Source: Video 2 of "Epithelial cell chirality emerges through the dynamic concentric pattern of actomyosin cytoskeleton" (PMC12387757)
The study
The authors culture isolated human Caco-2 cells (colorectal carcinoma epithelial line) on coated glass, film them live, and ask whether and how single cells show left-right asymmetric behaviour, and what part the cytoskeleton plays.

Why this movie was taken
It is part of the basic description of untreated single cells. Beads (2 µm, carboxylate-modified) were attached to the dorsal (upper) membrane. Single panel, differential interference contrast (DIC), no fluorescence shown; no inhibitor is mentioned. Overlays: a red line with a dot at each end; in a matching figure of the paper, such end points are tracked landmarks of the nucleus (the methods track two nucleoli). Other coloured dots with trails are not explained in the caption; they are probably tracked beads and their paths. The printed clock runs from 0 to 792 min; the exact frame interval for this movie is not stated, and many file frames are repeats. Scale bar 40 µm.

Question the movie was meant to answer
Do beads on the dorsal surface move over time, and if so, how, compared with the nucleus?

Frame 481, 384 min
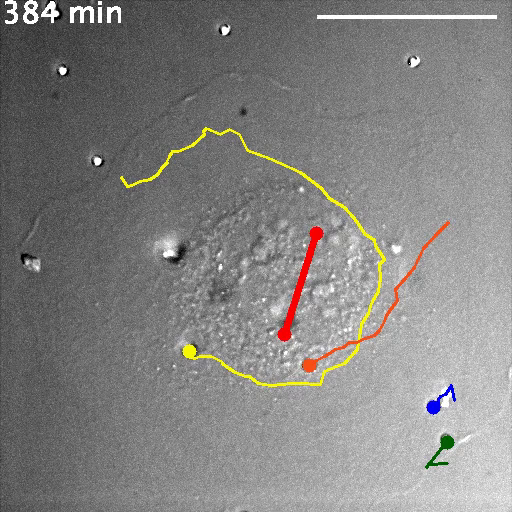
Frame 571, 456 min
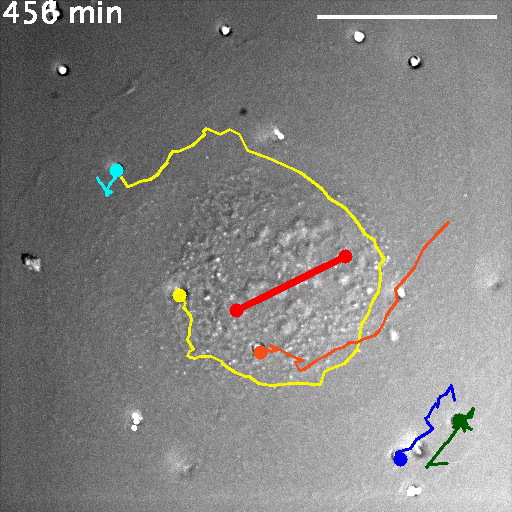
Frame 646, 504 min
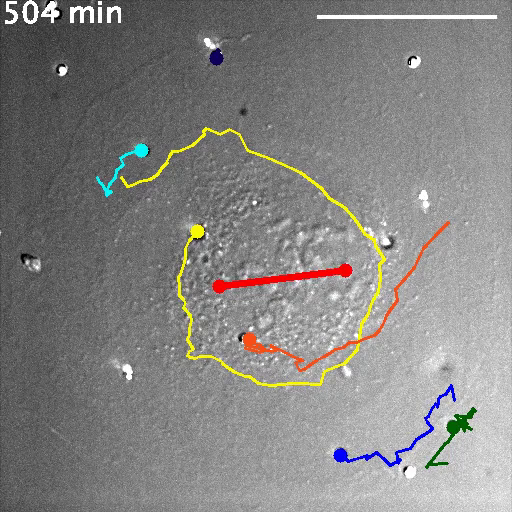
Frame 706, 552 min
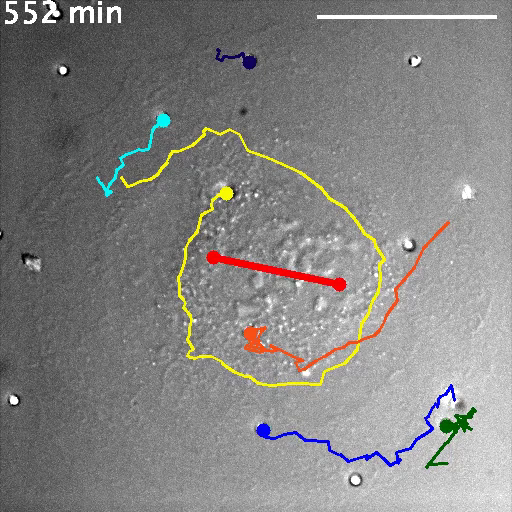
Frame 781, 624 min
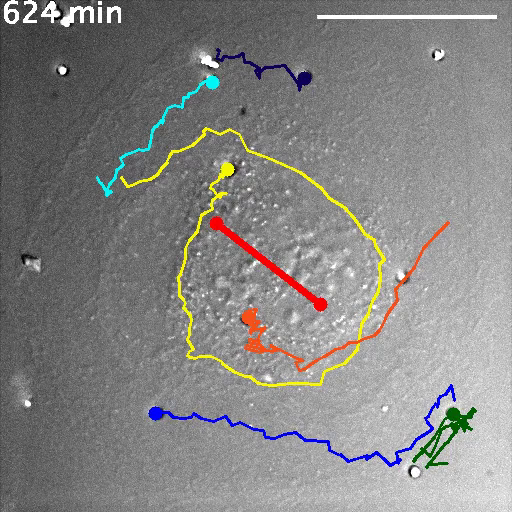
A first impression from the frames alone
The jittering bead shuttles along a nearly straight tangential line instead of wandering at random. Its trail is a bundle of roughly parallel strokes, about 10-16 µm long, close to perpendicular to the nuclear radius there. It runs clockwise (about 552-588 min), returns anticlockwise over a similar distance (588-624 min), and runs clockwise again around 732-756 min. Between runs it drifts little. Random loose attachment would give an isotropic cloud. A line suggests an elastic tether loaded and released along the flow, a bead switching between two opposed tangential supports, or travel along a peripheral actin bundle or margin fold. The notes report jitter and reversals but not this anisotropy.

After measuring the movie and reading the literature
One edge bead moves back and forth
One of seven tracked beads on one slowly swirling cell made a few long back-and-forth strokes along the cell's edge instead of joining the clockwise flow, twice going backwards while most of the other beads kept going clockwise; what drives it is unknown.

What could not be tested comes first. There is no actin or membrane channel under this bead, frames are 12 min apart, and the painted dot hides the bead: a ring test failed to certify it in more than half of the usable frames. So the cause is open, and the claim covers one bead of seven in one cell.

Taken from the overlay, the dark-green bead has no net tangential motion over 101 µm of path, but its 37 steps lie along the local tangent (3.2 against 1.4 µm RMS, axis 44° against about 47°, p=0.0005). This survives starting at 420 min, leaving out each bout in turn, and replacing the doubtful 396 min position (p 0.002-0.027).

The directionality sits in about four bouts: anticlockwise 372-396 min, clockwise 552-600, anticlockwise 600-624, clockwise 732-756. The other 23 steps are isotropic (ratio 1.25, p=0.72), and the bead drifts 5-7 µm between bouts. 'A nearly straight line' with little drift is therefore too strong; 'a few long strokes along the edge' is what is seen. The bouts were picked after seeing the track, and the last ends in a focus-shifted frame where the orange bead also jumps back.

The reversals do stand out: 5 of 37 steps are anticlockwise by over 3 µm, against 2 of 227 in the six other beads. During the clean return at 600-624, three of five other beads move clockwise in both intervals and two pause in the first; a small particle 10-12 µm nearer the nucleus moves clockwise in 15 of 15 intervals. A reversal of the whole flow is unlikely; one confined to the outer edge is not excluded.

Two beads lay still outside the margin until 312 min and left just before the blue and green tracks begin, so green was probably collected from the glass (inferred). Its attachment to the dorsal membrane is unproven.

My best guess, at 0.4, is pushing by margin folds: one ruffle touches the bead at 384 min, and ruffles slide along the edge in Video 5. Against it, no ruffle is seen in the clean return, and Video 5 ruffles drift mainly clockwise. A damped tether remains possible.

The paper reports only rotation and inward movement of beads, and its Fig 6C shows flow fading towards the periphery, which makes a margin bead outside the flow less surprising. Nearest outside paper opened: rearward bead transport on lamellipodia (PMC5299216). Only the tangential to-and-fro of one margin bead is left as new. Low-to-modest interest.

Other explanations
1) Damped elastic tether (about 0.2). For: largest steps are anticlockwise; the 600-624 return ended about 2.8 µm from the 552 min position. Against: it took at least two samples and the rest position drifted 5-7 µm.
2) Tracking or identity artefact, whole or part (about 0.2). For: hidden bead, failed ring test, 396 ambiguity, shifted 756 frame. Against: axis survives replacing the 396 point and dropping each bout; competitor at 564-660 stays put.
3) Travel on a peripheral actin bundle (about 0.1). For: tangential bundles at the periphery of control cells. Against: the paper calls stress fibres immobile and ventral; no actin channel here.
4) A few long steps happening to align by chance (about 0.1): only about 4 bouts carry the effect, chosen after the fact; outside them isotropic.
5) Local or whole-cell flow reversal: disfavoured; small particle 15 of 15 intervals clockwise, but it is 11-15 µm away, so reversal confined to the outer edge is not excluded. Stage drift: fixed spot, median 0.1-0.2 px.

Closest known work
PMC12387757 (source, passages read): same movie; bulk clockwise and centripetal bead motion, and (Fig 6C) weak mean flow at the periphery, which makes a non-flowing margin bead less surprising; no reversing bead.
PMC5299216 (nearest outside paper, passages read): poly-lysine beads on 3T3 lamellipodia move rearward; same kind of assay, but directed retrograde motion.
PMC3914813 (passages read): cites lateral waves around spreading cells (Doebereiner 2006, not opened); no bead cargo.
PMC2518865 (search abstract only): virus particles with confined and directed modes.
Left as new: tangential to-and-fro strokes of one margin bead against a clockwise flow; not found in 6 searches.

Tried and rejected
My first draft said the clockwise particle was 'a few µm' further in and that the neighbours kept flowing; measured, it is 11-15 µm away, and 2 of 5 other beads paused in one of the two intervals. DIC margin kymograph too noisy. First small-particle tracker locked onto an overlay gap at (449,430) and was redone with tight windows placed by eye. Ring test inconclusive for green. Reference spot (32,296) unreliable. MSD dip at 192 min lag: too few excursions for a period. Video 5 row-correlation (weak clockwise 1-3°, off-centre ring) not used as a rate.

